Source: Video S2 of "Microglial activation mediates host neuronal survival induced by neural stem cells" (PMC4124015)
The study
The authors culture 250 µm brain slices from adult male ICR mice (8-10 weeks old) on a porous membrane (0.4 µm pores), with or without embryonic mouse neural stem cells in the compartment below, and examine neuronal viability and the slices' own microglia.

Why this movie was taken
It shows the mock-treated condition, a live slice cultured without neural stem cells, to be compared with a co-cultured slice. Red is Alexa Fluor-IB4, an isolectin used to label microglia. There is one panel. According to the methods, confocal stacks of about 10 sections spanning up to 100 µm in depth were collected every 5 min for 4 h with a 20× objective at 35°C, and rendered in three dimensions. Scale bar 30 µm. A clock is printed under the bar; it reads about 10 min in the first usable frame and 0 in the last, so it does not simply run forward through the file.

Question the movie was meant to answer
Do labelled microglia in a slice without neural stem cells change position or shape over time, and if so, how?

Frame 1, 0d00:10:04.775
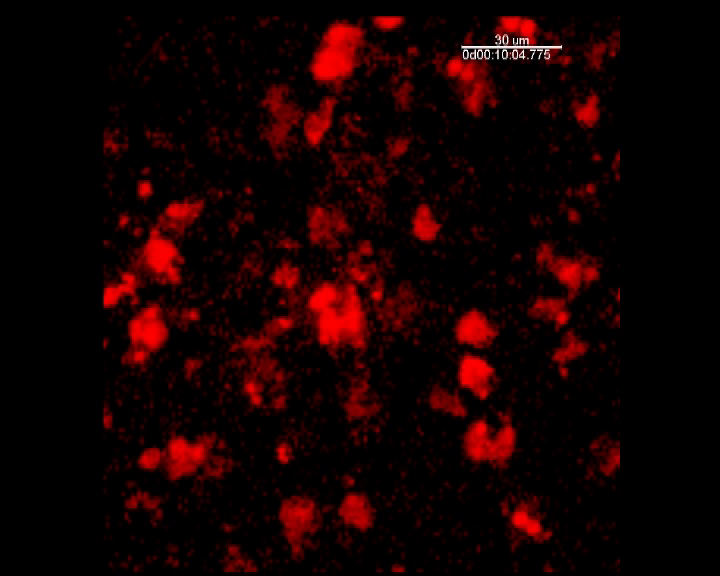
Microglia are the brain's resident macrophages. In intact adult tissue each keeps a small, fairly stationary soma and sweeps fine branched processes through its territory; injury signals such as ATP from damaged cells make them retract these branches, thicken, and sometimes migrate or engulf debris. Cutting a 250 µm slice severs neurites and vessels, so these microglia have met a strong injury stimulus. This slice has no neural stem cells beneath it, so it tests what the microglia do without signals from such cells. IB4 reports them by binding galactose-bearing sugars on their surface; it also binds vessel endothelium, but no continuous tubes appear here.

The labelled microglia look compact, and probably reactive: most bright ones are rounded or lobed bodies about 8–12 µm across, the largest about 15–17 µm, scattered singly or in close groups, with at most short, stubby extensions. Some form cups or touching clusters, such as the large notched body near the centre, which could be one cell bending around something or several cells overlapping in depth. Fainter, ragged profiles are probably deeper or weakly labelled cells. Long ramified arbors are not visible, though thin processes could be lost at this resolution. One frame cannot show whether any cell is moving.

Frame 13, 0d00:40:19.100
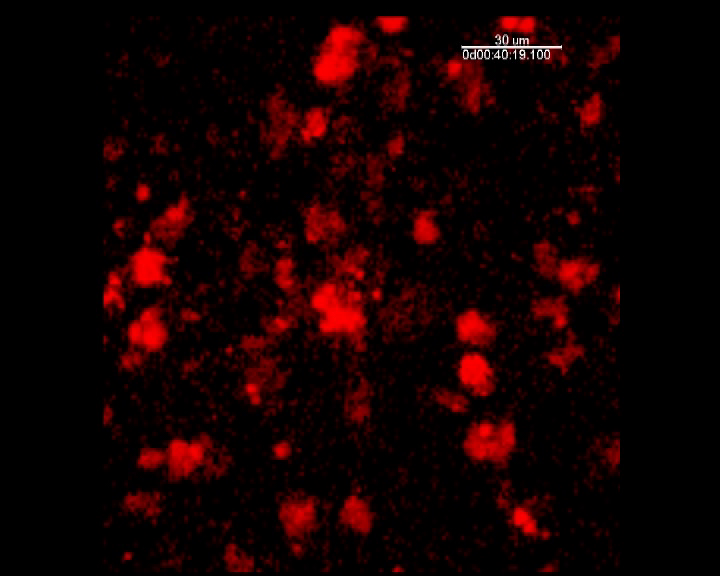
Most microglia hold their ground over these 30 minutes while reshaping their edges, so the slice's cells are alive and motile but largely not migrating; the shared drift is only about 1 µm. The clearest mover is a bright cell in the group at the left edge: its body shifts about 4–5 µm, mostly in the first 10 minutes, and draws away from the elongated cell above it, while the neighbour below stays put. That mismatch argues against whole-slice drift. The elongated cell meanwhile swings more upright.

Elsewhere the tailed, teardrop-shaped microglia near the top, just below the largest body, draws in its upward extension and rounds up, with a small bump left at its opposite end. A second pointed cell, above and right of the centre, blunts its tip. The notched body at lower right closes its cleft gradually, as the bright-tipped horn on one side moves toward the other; a neighbour sliding over it or a shift in depth remains possible. Such edge remodelling probably reflects local actin assembly and contraction. Without sustained travel in one direction, it looks more like local probing or retraction than chemotaxis. Bodies remain compact, and no branched arbor regrows.

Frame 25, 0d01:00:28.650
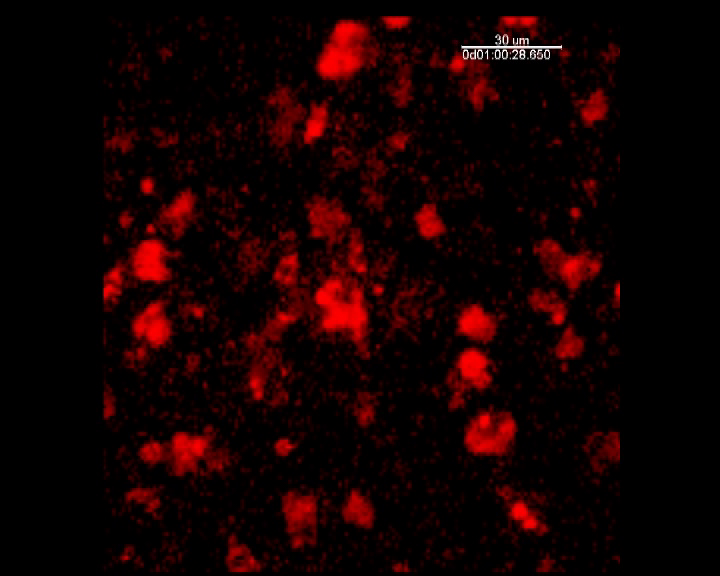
The microglia keep remodelling in place, and over these 20 minutes none travels a full body length. Nearly all the bodies shift together by about 1.5–2 µm, which is slice drift rather than migration. The teardrop-shaped cell near the top does not join in, so relative to its neighbours it has moved about 2 µm toward its lower end.

The central body sends out a tapering downward projection about 5 µm long within 10 minutes; by 20 only its base and a faint tip remain. A faint, elongated cell below the bright pair right of centre turns upright within 10 minutes and comes to touch the lower of the two, by crawling or by extending toward it. A ragged cell near the right edge draws in its arms and becomes compact. Below and left of the central cluster, patchy signal sharpens into a slanting strand in the second 10 minutes; a similar strand was there at 10 min, so this is better read as a faint structure varying in brightness or depth than as a newly grown process.

The lower-right body again shows a dark hollow, so its earlier filling did not last. Its cup could be a ruffle or a phagocytic cup, but no cargo is labelled. Such reversible change fits local actin-driven probing.

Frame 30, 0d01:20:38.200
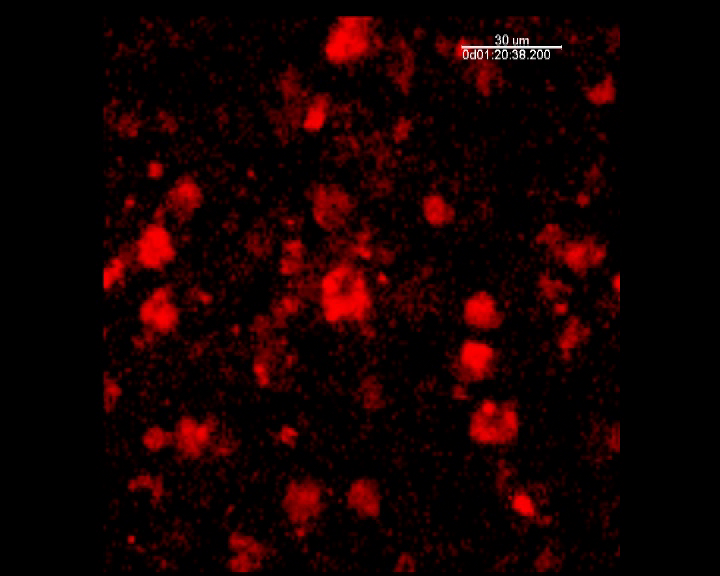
The microglia again reshape mostly without migrating: nearly every body shifts the same way by about 4 µm, so this is slice drift, and most neighbours keep their spacing. The teardrop-shaped cell near the top shifts less and so lags its neighbours by about another 2 µm, again toward its lower end.

The central cell changes most. Its downward projection is largely withdrawn, while the notch on its upper side becomes a dark hollow nearly ringed by IB4-positive membrane, already recognisable after 10 minutes and clearer after 20. Actin-driven folds closing into a phagocytic or macropinocytic cup could do this, but so could overlapping cells or a different depth, and no cargo is labelled. The lower cell of the bright pair opens a notch at 10 minutes and fills it by 20, whereas the lower-right cup keeps its hollow.

The faint cell that had touched that pair shrinks to a small spot and separates, so the contact was brief. Below the cup, a small two-lobed microglia draws into one oval body within 10 minutes, keeping a short spur at one end while a faint strand lies from its other end toward the cup. An elongated cell at the left rounds up in the second 10 minutes. The slanting strand becomes patchy.

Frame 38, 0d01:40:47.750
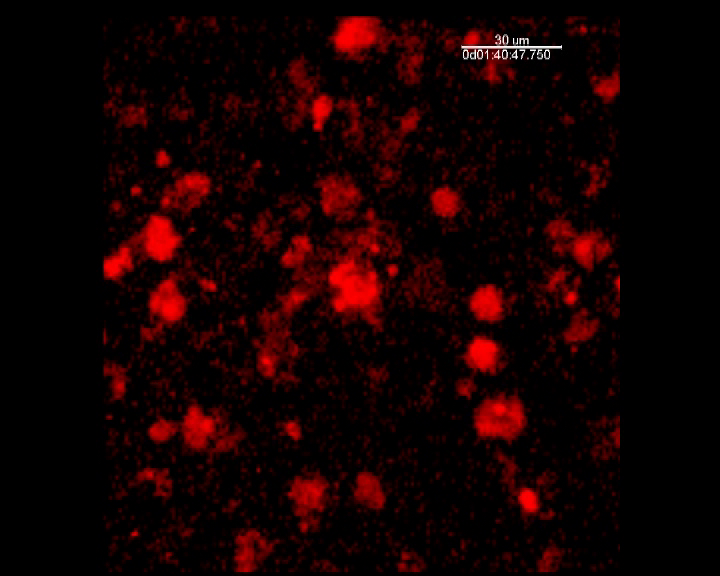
The microglia continue to remodel in place. Over 20 minutes most bodies shift the same way by roughly 3 µm, again slice drift, and neighbours keep their approximate spacing, so directed migration is still not evident in most cells.

The teardrop-shaped cell near the top grows a new tail: its lower end narrows within 10 minutes and by 20 ends in a small knob. This is the pole opposite the extension it withdrew in the first 40 minutes, and the side toward which it has been shifting relative to its neighbours, so it is probably a protrusion rather than a trailing tail.

The central cell's hollow is still open at 10 minutes and partly filled by 20, while a short projection reappears at its lower edge. A cup sealing over or a ruffle collapsing could do this, as could a change in sampled depth; without labelled cargo, engulfment remains unproven. The lower-right cell's open cup becomes a more closed outline with a faint interior, which raises the same alternatives. The upper-left cell that bears a faint tail stretches into a slanting, curved body within 10 minutes, whereas the bright pair becomes smoother and rounder. These cells therefore change shape independently, probably through local cortical actomyosin, rather than following one shared cue. None regrows a branched arbor.

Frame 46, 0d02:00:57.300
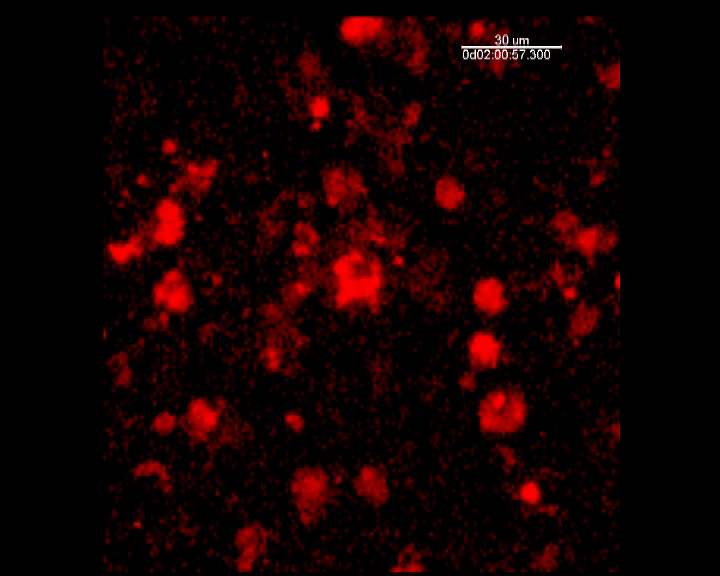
The microglia go on changing shape in place. Most bodies share a drift of about 2–3 µm; the bright cell at the left moves about 2 µm further from the neighbour below it and narrows, too little to establish migration. The teardrop-shaped cell near the top is the stronger candidate: it stays almost still while its surroundings drift, a relative shift of about 3 µm in the direction of its knobbed lower end, as in earlier intervals.

That cell keeps its tail for 10 minutes, then rounds up, leaving a small spot beneath it. Probably the tail thinned or retracted by actomyosin contraction, leaving a fragment or a tip on a tether too thin to resolve.

The central cell reopens its upper hollow within 10 minutes and still has it at 20, while its lower edge squares off. This weakens the earlier suggestion that the cup had sealed around something; a reversible ruffle or a change in sampled depth fits better. The lower-right cell opens upward in the second 10 minutes beside a bright spot on its rim. The spot has been there since the 10-minute view, when it tipped one horn of the cup, so it is a persistent rim lobe and not newly internalised label. Again, no branched arbor forms.

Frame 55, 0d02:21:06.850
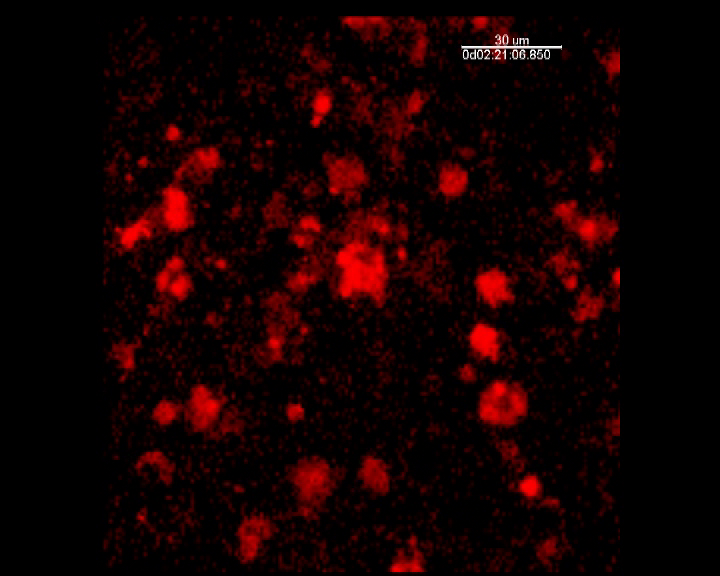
The microglia keep remodelling in place, and their shared shift of roughly 2–4 µm, larger toward the top and left, fits a drifting, slightly deforming slice better than migration. The teardrop-shaped cell near the top is the exception: it shifts only about 1 µm, so it has moved another 3–4 µm relative to its neighbours. Since the 1 h view this adds up to roughly 9 µm, about 7 µm per hour, always toward its knobbed end, which fits slow crawling with the knob in front; a difference in drift between depths could add to it.

That cell is again joined to the spot beneath it within 10 minutes. This favours a protrusion tip on an unresolved tether over a shed fragment. The lower-right cell's cup closes into a nearly complete ring by 20 minutes, with its bright lobe still part of the rim. The central cell's hollow shrinks but does not close, fitting repeated ruffling or changes in sampled depth.

At the left, the lowest bright cell opens a hollow within 10 minutes and looks lobed by 20, while the upper-left cell's tail sharpens into a thin, curved process reaching toward the bright cell below. Actin-driven protrusion probably underlies this, but a single process is not a regrown arbor.

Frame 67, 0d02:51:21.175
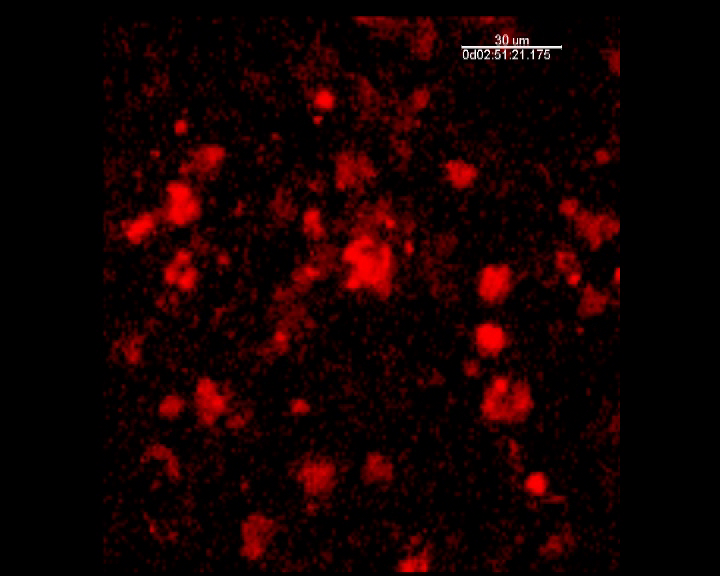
Most microglia still probe locally rather than migrate: over these 30 minutes most bodies share a drift of roughly 2–3 µm, and neighbours keep their spacing. The teardrop-shaped cell's lag falls to about 1 µm, near the scatter of the other cells, so its relative movement has slowed.

The upper-left cell's thin, curved process fades and blunts within 10 minutes, but a short, bright-tipped spur points toward the same neighbour again by 20 and is still there at 30. The protrusion therefore shortens and re-forms, or flickers at the detection limit, rather than being lost. A small hooked cell beside the central one draws into a compact, upright body over the first 20 minutes, and the bright pair becomes smoother. Cortical actomyosin contraction probably drives these changes.

The teardrop-shaped cell separates from its spot within 10 minutes, yet the spot stays about 6 µm from the cell's centre. Because it keeps pace with this cell, it is more likely a tip on an unresolved tether than a loose fragment. The lower-right cell keeps its hollow and the lowest bright cell at the left stays lobed, showing that some folds outlast 30 minutes. Neither shows identifiable cargo, and no branched arbor regrows.

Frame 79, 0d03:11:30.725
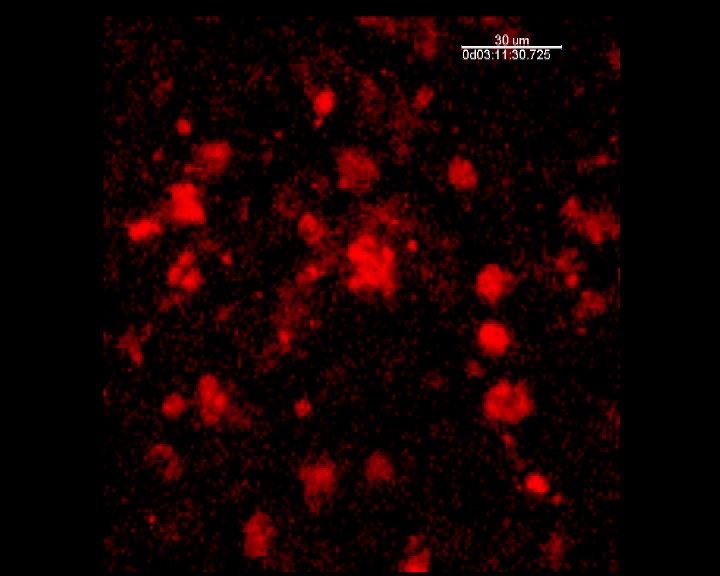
The microglia remain anchored and keep remodelling their surfaces. Shared drift is now only about 1 µm or less, so the larger shifts seen earlier came from the slice, and the cells' lack of travel is easier to see.

The teardrop-shaped cell near the top reconnects with its spot within 10 minutes and is still joined at 20. This second rejoining strengthens the case for a tail tip on a thin tether, which probably thickens and thins as membrane and cytoplasm shift along it. The bright cell at the left develops pointed corners and concave sides by 10 minutes, then broadens at its base, consistent with local protrusion between anchored points. The small cell beside the central one narrows to a crescent, then rounds up.

The lower-right cell's hollow shrinks and its rim becomes more even. A fold may be collapsing, or the sampled depth changing; no cargo is identifiable. The upper cell of the bright pair grows angular, reversing its smoothing. No branched arbor regrows.

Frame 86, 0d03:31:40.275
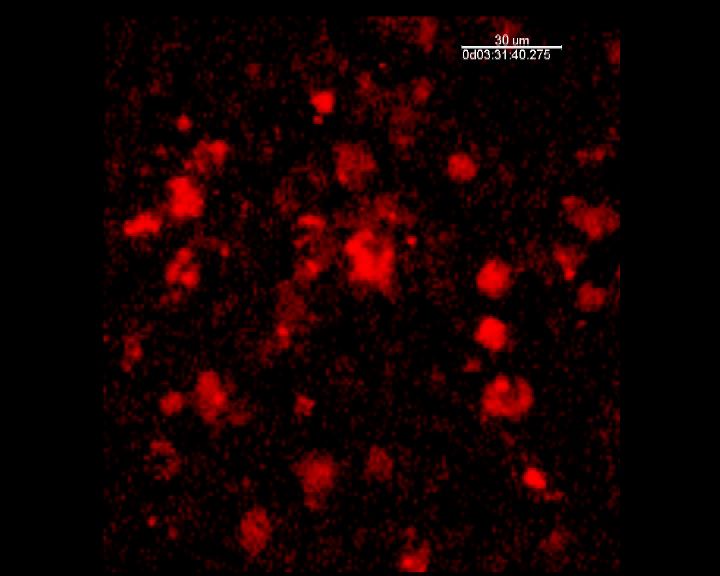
The microglia keep folding and unfolding their surfaces in place: most bodies share a shift of about 1–2 µm, again slice drift, and none migrates.

The small cell beside the central one changes most. Its rounded body broadens within 10 minutes, and by 20 its signal is a thin band with ragged patches below. It may be flattening into a curved sheet, but loss of part of the cell from the sampled depth could look the same. The central cell's notch widens upward while its lower corner tapers. The lower-right cell's hollow reopens within a C-shaped rim, so its earlier shrinkage was not lasting closure and gives no evidence of completed engulfment.

The teardrop-shaped cell keeps its tail for 10 minutes, then separates from its spot again, as expected of a tether near the detection limit. The bright cell at the left loses its pointed corners, probably as cortical tension smooths it. No branched arbor regrows.

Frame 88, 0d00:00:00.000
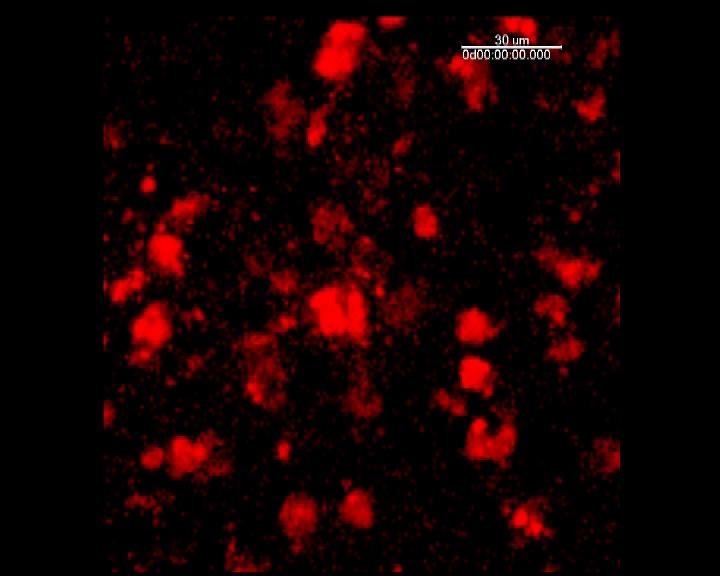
The clock is back at zero, so this is the recording's starting state, and the interval is best read as the reverse of about 3.5 hours. Most microglia were already compact and unbranched at the outset, so most retraction after slicing came before imaging. One process was still being withdrawn: at zero the teardrop-shaped cell near the top reaches the large body above it with a thin process about 8–9 µm long, which is a short stub in the 10-minute view.

From zero to 3 h 31 min most recognisable bodies shift the same way by roughly 12–20 µm, more toward the top and left. Their broad arrangement survives, so a drifting, slightly deforming slice explains most of this; the large body near the top at zero is carried out of view. The teardrop-shaped cell shifts only about 9 µm, so it ends about 10 µm from where its neighbours' drift would have carried it.

The lower-right cell is an open cup at zero and a C-shaped rim later, with a bright lobe on the rim both times. This suggests recurrent folding at one site rather than a single completed engulfment. The central cell starts with a narrow cleft and later has an upper notch, while the lowest bright cell at the left goes from solid to lobed. Cortical actomyosin probably drives this, although changing depth may contribute. These cells mainly remodel locally, with one possible slow migrant and no regrown arbor.

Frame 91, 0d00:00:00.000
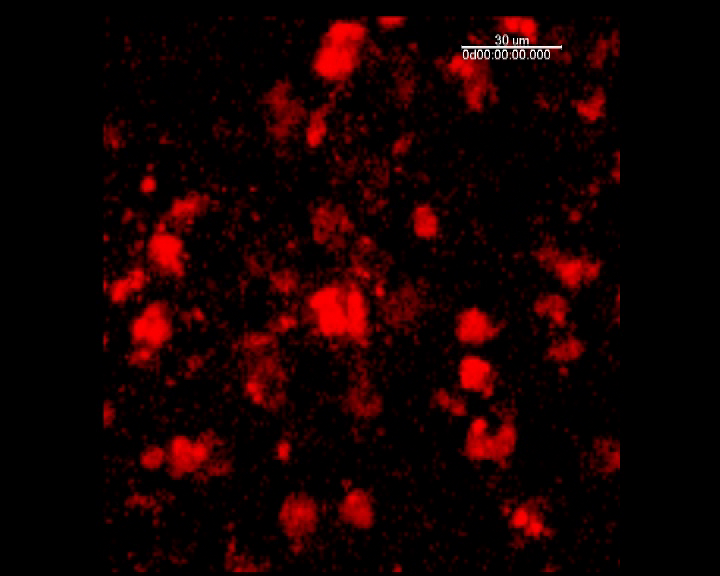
The microglia show no change here, because the clock stays at zero and every recognisable cell keeps its position and outline, including the central cell's cleft and the lower-right cell's open cup. With no recorded time passing, this is a held view of the starting state. It is not evidence that the cells have become quiescent.

The scene does support reading zero as the beginning: the elongated microglia at the left still reaches the bright cell below it, the pair described as separating after the 10-minute view, and the teardrop-shaped cell near the top still has the thin process it later withdraws. Across the recording, then, most cells start compact and unbranched, repeatedly fold and extend their surfaces, and largely stay among the same neighbours as the slice drifts, with the teardrop-shaped cell the main exception. This fits reactive microglia probing locally, probably through actin remodelling, but neither the signals driving it nor any engulfed cargo is labelled. Whether neural stem cells alter this behaviour needs the co-cultured slice for comparison.

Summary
Microglia are brain macrophages that respond to injury by retracting branches, remodelling their surfaces and sometimes migrating or engulfing debris. Here nearly all IB4-labelled cells are already compact and unbranched at clock 0 (shown last), so most retraction after slicing came before imaging; the teardrop-shaped cell near the top still withdraws one thin process, about 8–9 µm long, in the first 40 min. To about 3 h 31 min the cells keep remodelling, probably through cortical actin and myosin. The lower-right cell is an open cup at 0 and 10 min, filled by 40 min, nearly a ring by 2 h 21 min, less hollow at 3 h 11 min and C-shaped again at 3 h 31 min. The central cell's cleft becomes a ringed hollow by 1 h 20 min, then partly fills and reopens. The upper-left cell's thin process is clearest at 2 h 21 min, fades within 10 min and re-forms as a short spur. Most bodies shift together by 12–20 µm, mainly because the slice drifts and deforms. No branched arbor regrows, and no engulfed cargo can be identified.

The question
The movie answers this well for shape and fairly well for position. Shape changes throughout, as clefts, cups, tails and short protrusions form and disappear. Once the shared drift is removed, most cells move less than about 1 µm in 20 min and keep their neighbours. The clearest exception is the teardrop-shaped cell, which ends about 10 µm from where its neighbours' drift would have left it; smaller shifts, such as 4–5 µm in the bright cell at the left, also occur. Young-adult mouse microglia in other acute slices likewise keep their somata nearly still, although those cells are ramified (PMC13365027). In the paper's co-cultured slice, the same automatic tracking finds about 11% of bodies moving more than 5 µm in 20 min, against about 1% here, so the low movement here is not simply a blind method. These are single slices with different cell density, so they cannot prove what neural stem cells change. Changing depth and overlapping cells also limit the measurement.

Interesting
First, cups recur at the same sites in the lower-right and central cells, and the lower-right cup keeps one bright rim lobe throughout. Repeated ruffling or failed engulfment could explain this. I am fairly sure the outlines recur, but unsure of the mechanism. Imaging F-actin, a fluid tracer and labelled debris at finer depth steps, with actin inhibition, would test it.

Second, the teardrop-shaped cell seems to reverse polarity. It withdraws a process at one end, grows a knobbed one at the other by 1 h 41 min, and between 1 h and 2 h 21 min moves about 9 µm toward the knob relative to its neighbours. Slow crawling led by the knob would explain this; a different drift at its depth could mimic it. Confidence is moderate for the relative movement and low for the mechanism. Tracking with fixed tissue landmarks and a membrane reporter would help.

Third, some processes last. A small, rounded cell below the lower-right cup keeps a short spur at one end throughout, and from about 1 h 10 min a faint strand toward the cup, reaching roughly 14 µm from its centre by 2 h. Compact microglia may therefore still hold single unbranched processes while failing to rebuild an arbor, although the strand could belong to a dim neighbour. A microglial reporter such as CX3CR1-GFP, with focal ATP, would test this and confirm the cells' identity.

